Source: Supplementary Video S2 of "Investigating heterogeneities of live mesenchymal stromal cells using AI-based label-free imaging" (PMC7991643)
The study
The authors train neural networks (U-Net plus conditional GAN) on paired phase contrast and immunofluorescence images of fixed human bone marrow-derived mesenchymal stromal cells (MSCs), then use them to compute fluorescence-like images from phase contrast alone.

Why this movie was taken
To apply the trained models to a live, unstained MSC and follow several markers in the same cell. It is a single-panel composite of five separately predicted channels: nucleus and the MSC markers CD105, CD29, STRO-1 and CD44. All colour is model output, not measured fluorescence, so a coloured patch is not proof of a real structure. The text supplied does not say which colour is which channel; blue is probably nucleus, but this is unsure. No drug or other treatment is mentioned. Phase contrast was taken with a 20x objective in an incubator, nominally every 2 min for 48 h; the printed clock (h:min:s) runs from 00:00:00 to 47:56:42. The file has 1341 frames. Scale bar 100 µm.

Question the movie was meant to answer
How do the predicted level and position of each marker within one live cell behave over two days?

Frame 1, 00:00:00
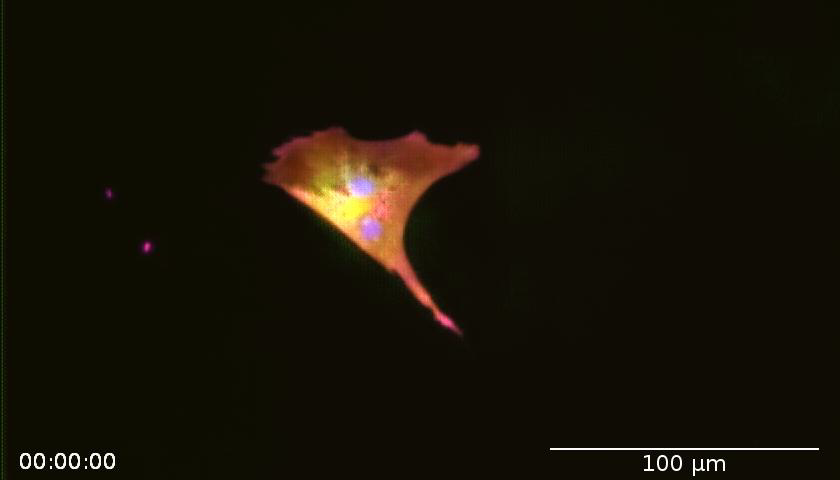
This is a single human bone marrow stromal cell, a crawling, matrix-adherent cell that normally grips its substrate through integrins, pushes out a thin actin-driven lamella and uses myosin contraction to pull its rear along. CD29 (integrin β1) is part of that grip, CD44 binds hyaluronan, CD105 is a TGF-β co-receptor, and STRO-1 marks a stromal precursor-rich subset. The experiment asks how the level and position of these markers vary within one unstained cell over two days. Every signal is inferred from phase contrast, so a change in cell thickness or texture could pass for a change in protein.

The cell is spread and polarised, as if for migration: a broad, ragged-edged lamella about 80 µm across fans out opposite a narrow tail, and the smooth concave sides between its corners suggest cortical tension between adhesions. Direction of travel remains a guess from one frame. Combined marker signal peaks around the cell centre, probably where the cell is thickest and rich in ER, Golgi and vesicles. Two round, probably nuclear patches lie about 16 µm apart. The cell may be binucleate, but each is only about 9 µm wide, small for an MSC nucleus, so the model may be misreading other structures.

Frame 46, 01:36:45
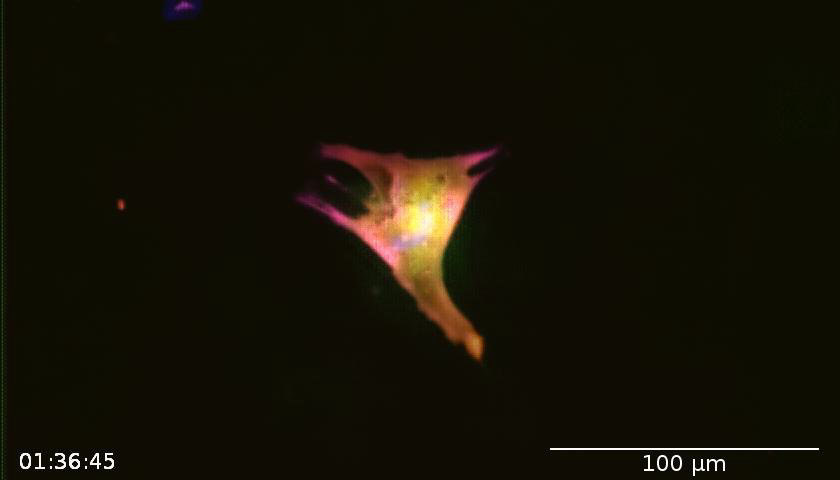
The cell has reversed polarity: its former tail now protrudes while its original lamella is being pulled in. The tail first thinned, forked and shortened by nearly 20 µm within about half an hour, probably as myosin tension overcame adhesions at its tip. From about 45 minutes its end broadened into a ragged edge, then advanced roughly 30 µm as a thick process, suggesting renewed actin assembly and new integrin-based attachment. Meanwhile the old front withdrew late and unevenly. It opened into forked strands around cell-free gaps, as expected where a few adhesions hold while the membrane between them retracts. The central marker peak moved about 25 µm away from this side, so the cell body is probably following.

The binucleate reading now looks weak: one nuclear-like patch faded, the other is now a faint smear, and similar signal flashed at a thin corner where no nucleus could plausibly sit. The markers' changing blend therefore cannot yet be read as changing expression.

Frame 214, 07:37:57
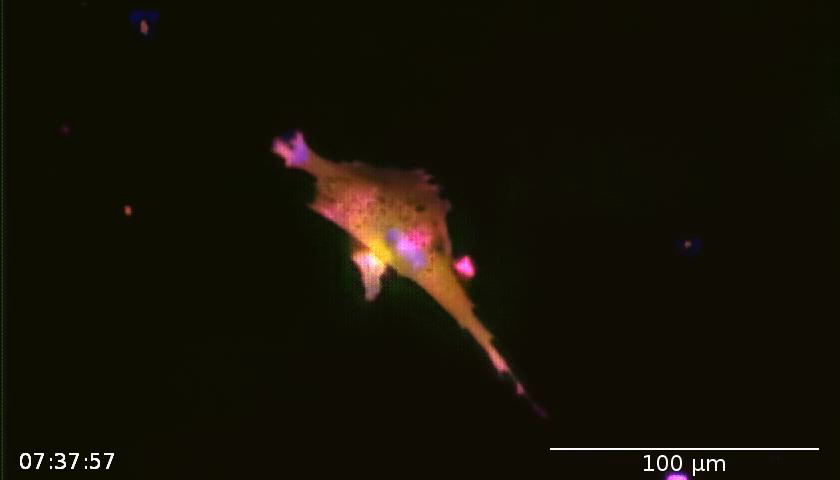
The cell is in a tug-of-war between adhesion sites, and its apparent reversal has not become sustained migration: the nuclear-like patch has shifted only about 10 µm since 02:35, so my earlier reading that the body was following looks wrong. The new tail process shortened again by nearly 20 µm, regrew by 03:39, held for two hours, then lengthened about 30 µm by 06:40 with a broadened end that suggests fresh attachment. It has since thinned into a beaded strand, as expected if cytoplasm drains back while the tip still grips.

Meanwhile the old lamella refilled its gaps and persisted. One of its corners pulled in late, leaving a serrated margin and turning the triangular cell into a spindle. The lobe that seems to stick out beside the body is not a protrusion: a loose particle approached from 07:12 and lies against the cell now, and the model paints it with marker signal all the same.

One nuclear-like patch about 13 µm wide recurs from 02:35, supporting a single nucleus, although its signal also appears falsely at process tips. Marker blends fluctuate without a clear trend.

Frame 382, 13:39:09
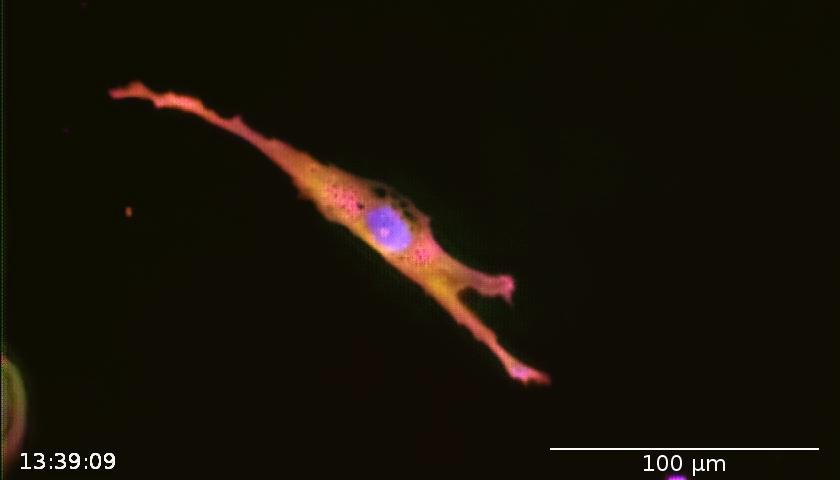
The cell has given up its lamella for a long bipolar shape, growing from about 140 to 220 µm tip to tip by 13:19 before slipping back to about 195 µm. Most of the gain came from the old-front side, where one corner drew out about 60 µm over the first four hours, then paused, pulled back slightly and regrew. Microtubules probably support this shaft while actin drives its tip. The tail refilled and stayed roughly in place at first. By 12:41 its tip had swept sideways about 30 µm, and it held there until about 13:32. It then lost some 20 µm within seven minutes, suggesting weak new adhesions.

The lamella narrowed and frayed into strands around gaps. By 13:13 a new blunt branch, nearly 30 µm long, had appeared near the tail, splitting that pole. The nuclear-like patch shifted about 10 µm toward the long process, so pull remains nearly balanced.

That patch is now compact, about 17 µm across, firmly supporting one nucleus. Marker blends still show no trend.

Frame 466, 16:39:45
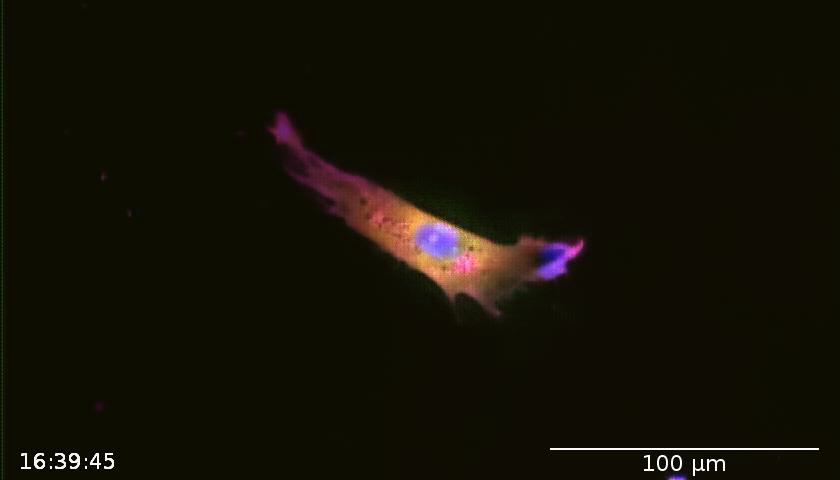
The tug-of-war has finally tipped: the cell let go of its long process and moved its body toward the former tail, showing clearer directed movement than before. For about two hours the nucleus barely moved while the long process thinned, briefly branched and refilled with its tip nearly fixed. Between 15:41 and 16:07 that tip recoiled roughly 40 µm, then crept in further, leaving a ragged, tapered end. The nucleus travelled over 20 µm in the hour from 15:41, more than half of it during the recoil itself, so stored contractile tension probably broke the tip adhesions and pulled the rear in.

The opposite pole widened before this release, so new grip there probably raised the tension. It then opened around a gap and turned sideways into a forked fan, while the cell shortened to about 125 µm.

The nuclear-like blob at this pole is probably a thick, ruffled edge misread by the model, since the real nucleus remains distinct. The retracting end's altered marker blend could likewise reflect thinning rather than expression.

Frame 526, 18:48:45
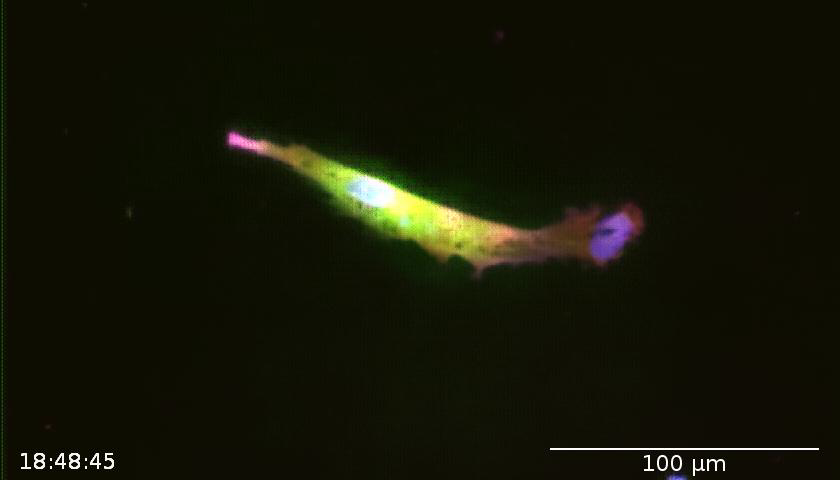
The cell has reversed again: the nucleus moved about 30 µm back toward the end that had just retracted, so the directed movement I described earlier was only a brief swing. That end frayed into strands but regained grip, its tip advancing about 25 µm by 17:44 before slipping slightly. The nucleus made most of its shift in the same hour, probably drawn by contraction against these renewed adhesions, then nearly stopped.

The opposite pole extended roughly 25 µm as a thin spike by 18:03, slipped back about 20 µm within seven minutes, then regrew into a ragged fan. The side branch between the poles widened and forked, but withdrew largely within half an hour. The cell is now a 155 µm spindle, probably stretched between two competing adhesive ends.

Predicted CD105, if this movie shares its companion's colour key, nearly doubled in the body within 13 minutes of 16:39 and stayed high, while the other signals barely changed. New synthesis of a receptor is unlikely to act so fast. Spread area hardly changed during the jump, so thickening is not shown either, but signal spilling past the cell edge rose with it, favouring a changed phase halo. The nuclear-like patch at the fan vanished with the spike and returned as it broadened, supporting ruffle misreading.

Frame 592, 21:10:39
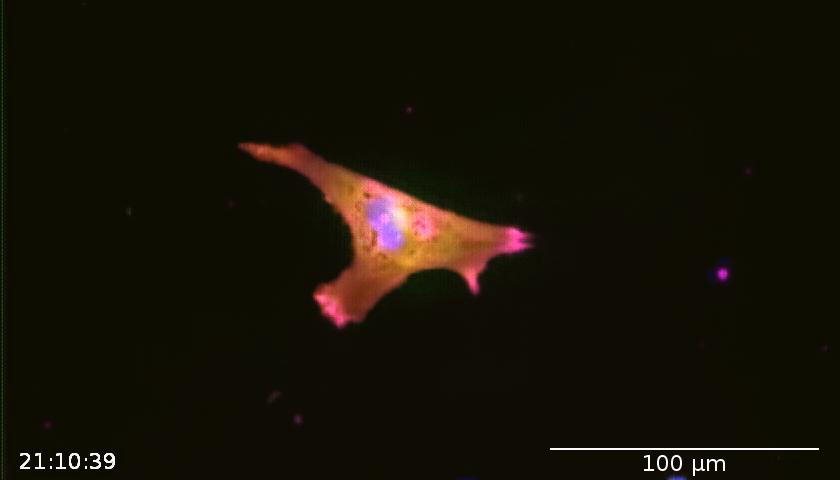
The cell has broken its two-ended stalemate by growing a third adhesive pole from its flank, near where the earlier side branch withdrew. By 19:14 a small lobe had emerged there, and over the next 90 minutes it widened, narrowed and widened again, probably through repeated actin protrusion and retraction. By 21:10 it had split into a thick arm reaching about 40 µm from the nucleus and a small spike, with a concave, tension-bearing edge between.

The fan pole could not keep its grip. Its tip withdrew about 20 µm by 19:33, re-fanned by 19:53, shortened by about 40 µm by 20:31, regrew nearly 30 µm by 21:04, then lost that gain within seven minutes. The opposite end thinned to a thread but held, then refilled, so its adhesion evidently survived. The nucleus moved about 14 µm sideways and turned toward the new arm, as expected if actomyosin pull is reorienting.

Predicted CD105 in the body fell by about a third between 20:31 and 21:04, and its spill past the edge faded. Spread area rose only slightly meanwhile, so the fall fits a weaker phase halo better than a large change in thickness, and lost protein is not shown.

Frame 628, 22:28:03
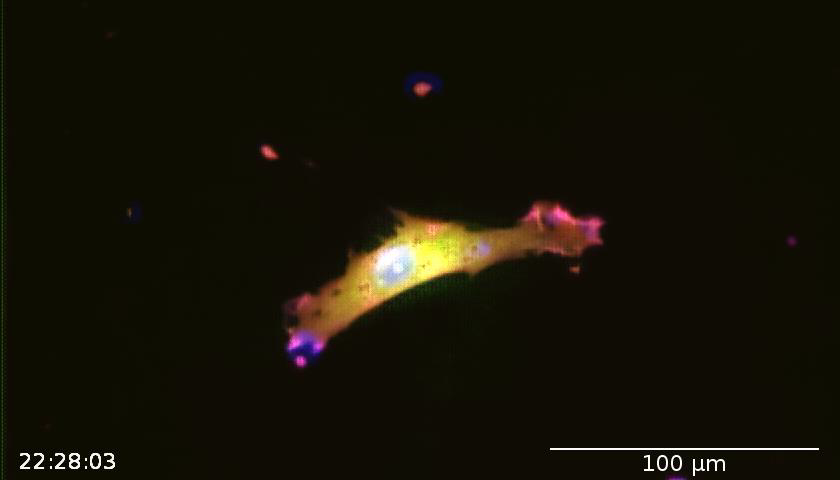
The cell has resolved its three-way pull by releasing the oldest arm, leaving a curved spindle about 125 µm long. The fan pole recovered: it extended about 35 µm by 21:55, thinned to a stalk behind a broad tip, slipped back about 15 µm, then re-fanned. The new flank arm lost over 25 µm in seven minutes, shrinking to a stub at 21:30, but regrew and thickened, suggesting firmer adhesions.

The nucleus stayed put until 21:49, then moved about 13 µm toward this arm by 22:15 while the opposing arm frayed into strands and its tip parted as a fragment, distinct by 22:08. Between 22:21 and 22:28 the rest of that arm collapsed by about 40 µm, leaving a serrated flank and a faint trail toward the fragment, probably torn membrane or a retraction fibre. Its adhesions thus probably failed gradually under actomyosin tension before recoil.

The body's predicted CD105 rose modestly as the cell became slightly less spread, which thickness or halo could explain. A small nuclear-like spot recurs beside the nucleus; a micronucleus or vesicle cluster is possible, but so is misprediction.

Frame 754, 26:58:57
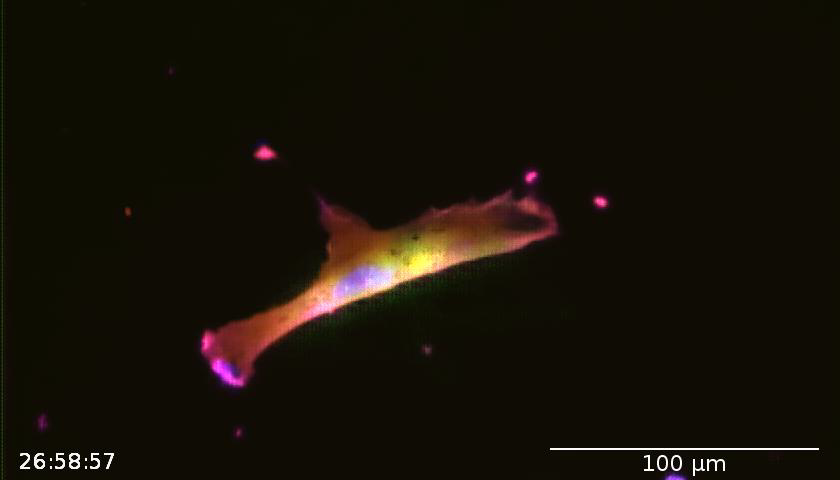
The cell did not finish its three-way pull as I said: by 23:13 the collapsed arm was back as a process about 40 µm long, pointing at the fragment it had left. A surviving membrane tether or adhesive residue could have guided this regrowth. By 23:58 the arm was a thin, curved thread, and by 24:04 it had parted from the fragment. The flank then spread a broad lamella, whose corner drew out a thread to the same spot by 26:33, lost it by 26:46 and has just formed a new concave-sided point there.

The far pole gripped poorly. It collapsed by about 35 µm within seven minutes at 24:24, recovered by 24:43, hung its tip on a stalk at 25:15 that looked severed at 25:22, re-formed, and lost another 25 µm in the last seven minutes. The pole nearer the nucleus meanwhile advanced about 30 µm. The nucleus swung back and forth, netting about 13 µm toward the advancing pole, so progress is real but slow. It also elongated along the cell axis, as expected under stretch.

The body's predicted CD105 flared at the 24:24 collapse and faded as the pole spread again, as expected if thickness or halo sets it. The small nuclear-like spot did not persist, weakening the micronucleus idea.

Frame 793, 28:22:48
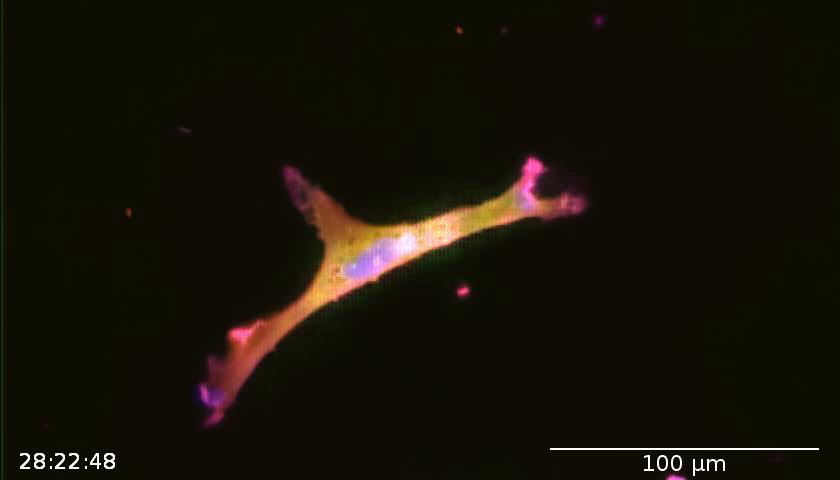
The cell stretched between its two main poles until both gave way. It lengthened from about 135 to 190 µm by 28:09, with both ends advancing, then lost about 30 µm in 13 minutes as the far pole slipped back into a forked tip and the near pole frayed. Myosin tension probably exceeded what these young adhesions could hold.

The flank corner regrew and rejoined the fragment by 27:24, supporting guidance by a tether or residue. It then alternated between thread and thick arm, thinnest at full stretch and refilled after the recoil, so the arms probably share a limited supply of cytoplasm and membrane. The nucleus hardly moved until that release, then shifted about 9 µm toward the far pole, so the slow progress I described was not sustained.

The nuclear patch was compact at maximum stretch, weakening my stretch-elongation reading. A second patch 40 µm away recurred, grew, then vanished, suggesting misprediction, perhaps of a local thickening. Marker blends show no lasting trend.

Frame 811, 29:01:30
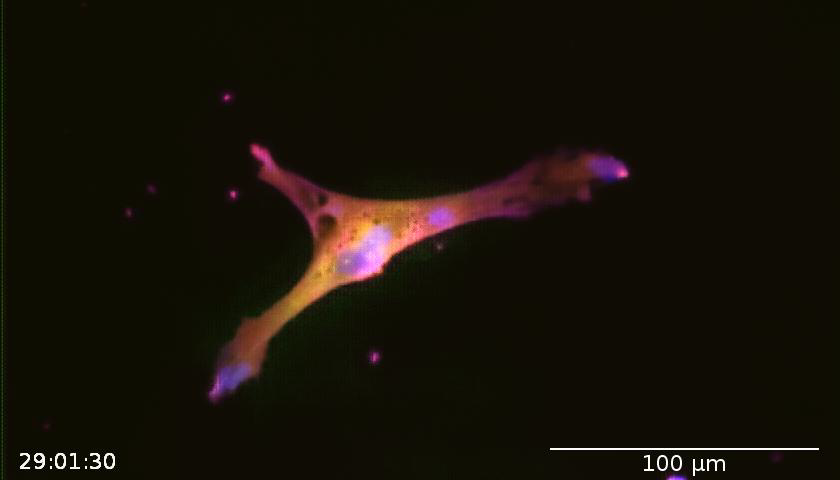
The cell now holds its centre on three arms that slip and regrow in turn, so last interval's loss of grip was only brief. The far pole re-fanned within seven minutes, advanced over 20 µm by 28:35, slipped back a similar distance into a fork, then regained most of it. The near pole meanwhile narrowed at its base, stretched to a thread by 28:48, then recoiled more than 20 µm into a short, thick arm.

The nucleus moved only about 5 µm net through these slips, probably because the remaining arms, including a flank arm now about 15 µm longer, braced it or the thread carried little tension. A small lobe beside the nucleus twice appeared and withdrew, as expected of local actin bursts. A dark patch at the flank arm's base persisted from 28:42 and was joined by another, suggesting thinning, gaps or vacuoles.

Nuclear-like signal marks changing arm tips and recurs along the far arm, further supporting misprediction. The body's marker blend shows no lasting trend.

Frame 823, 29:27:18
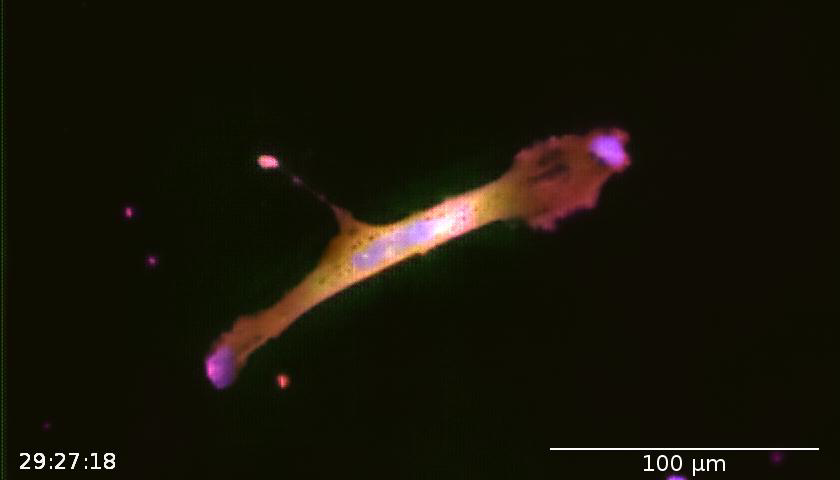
The cell has largely disengaged its flank arm and straightened into a bipolar spindle. The arm narrowed by 29:07, then within seven minutes became a thread tipped by a bulb, and it is now beaded. Cytoplasm probably drained into the body while the tip kept its grip. Beading is typical of a membrane tube under tension that has lost cytoskeletal support. The dark patches at its base vanished as it drained, so they were more likely thin areas or gaps than lasting vacuoles.

As the arm drained, the near pole recoiled nearly 20 µm, then regained about half. The far pole briefly tapered forward, slipped back by 29:20, then spread a ragged fan over 30 µm wide, perhaps using freed cytoplasm and membrane. The nucleus shifted about 12 µm toward it, supporting the flank arm's bracing role.

The nuclear patch also lengthened to about 35 µm though the cell's length barely changed, suggesting sideways squeezing in the narrower body, unless the model has merged it with the neighbouring patch.

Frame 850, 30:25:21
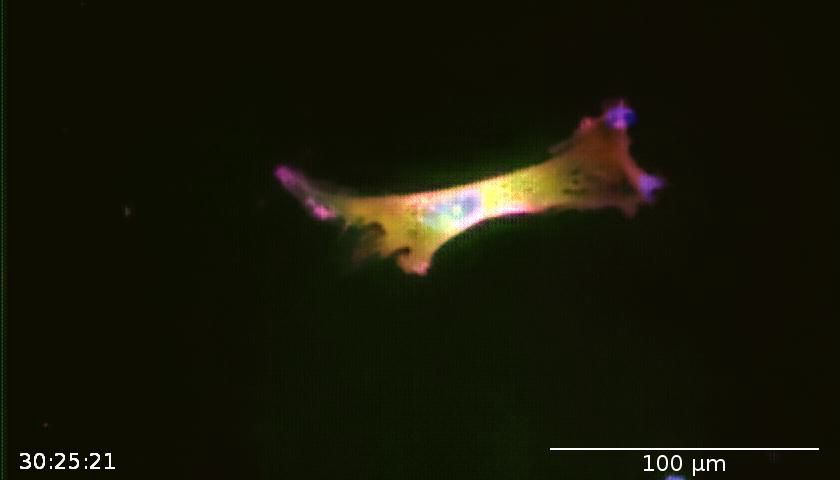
The cell has swapped rear anchors: it lost its near pole and now stretches between the far pole and the flank arm I wrongly called largely disengaged. That arm refilled along its thread by 29:46, taking in the bulb, and lengthened over 10 µm by 29:59. Within seven minutes it collapsed by about 35 µm, while the near pole drained to a thread with its tip still fixed. The nucleus moved about 12 µm toward the far pole, as expected when opposing pull weakens.

The near pole then gave way in two steps, slipping about 25 µm by 30:18 and receding a further 65 µm by 30:25. It left a hooked, torn-looking margin, probably as myosin tension overcame its tip adhesions. The flank arm regrew nearly 20 µm and the far pole advanced about 15 µm into two points, perhaps using freed membrane and cytoplasm.

The nuclear patch became a compact oval about 20 µm long by 29:59, favouring merging with neighbouring false signal over my squeezing idea. The body's predicted CD105 rose by over half in the same seven minutes as the final release, while spread area fell, so this rise fits sudden thickening or halo rather than changed expression.

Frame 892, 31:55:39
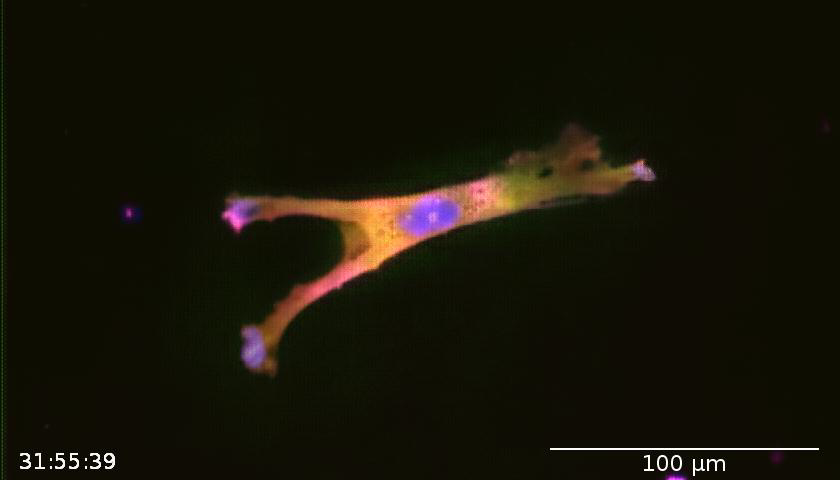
The cell has rebuilt the near pole it had just lost, so it did not truly swap rear anchors; it now pulls against two rear arms at once. Within 13 minutes of the release, a thread at least 35 µm long had reappeared from the torn margin. That speed suggests cytoplasm refilling a surviving membrane tether rather than a wholly new protrusion. The thread thickened and shortened by 30:57, stretched out by over 20 µm, then refilled by 31:23.

The flank arm did the opposite at first: it collapsed by over 40 µm between 30:44 and 30:51, just as the near arm thickened, then regrew some 35 µm toward the old fragment. The smooth concave edge between the arms suggests cortical tension. The far pole lunged, slipped back and thinned around gaps, its tip ending close to where it started. The nucleus swung both ways, netting 10 µm toward the rear arms.

It stays a compact oval with bright spots, possibly nucleoli. The body's raised predicted CD105 fell back within 13 minutes of 30:44, while the flank arm was collapsing and the cell became less spread. Thinning therefore does not explain this fall, which is still too quick to be read as lost protein.

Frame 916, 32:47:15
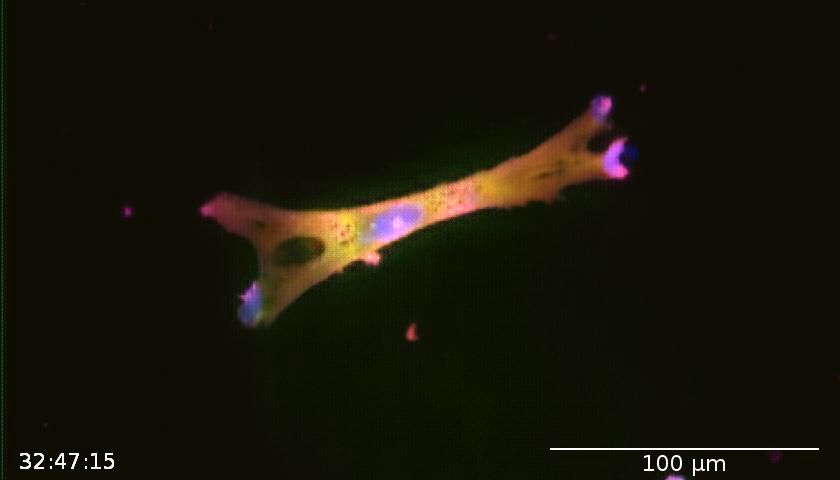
The cell is joining its two rear arms into a single web, so separate anchors are becoming one broad adhesive edge. The near pole first recoiled almost 20 µm within seven minutes, thinned, then refilled with its tip nearly fixed. The flank arm widened and gained about 8 µm. From 32:15 a thin sheet advanced between them, carrying the concave edge outward about 30 µm by 32:47, as expected if actin-driven spreading outpaces the cortical tension I inferred there. An oval, dark area about 19 µm long now lies within the sheet, probably a hole or a very thin patch left as the membrane spread around it.

The far pole reached out until 32:21, slipped back roughly 20 µm, then sent a thin process sideways that was gone within seven minutes. The nucleus first drifted toward this pole, then moved about 20 µm rearward, fastest after the slip, suggesting the rear adhesions now win.

A marker hotspot behind the nucleus strengthened, then faded, so lasting redistribution is not shown.

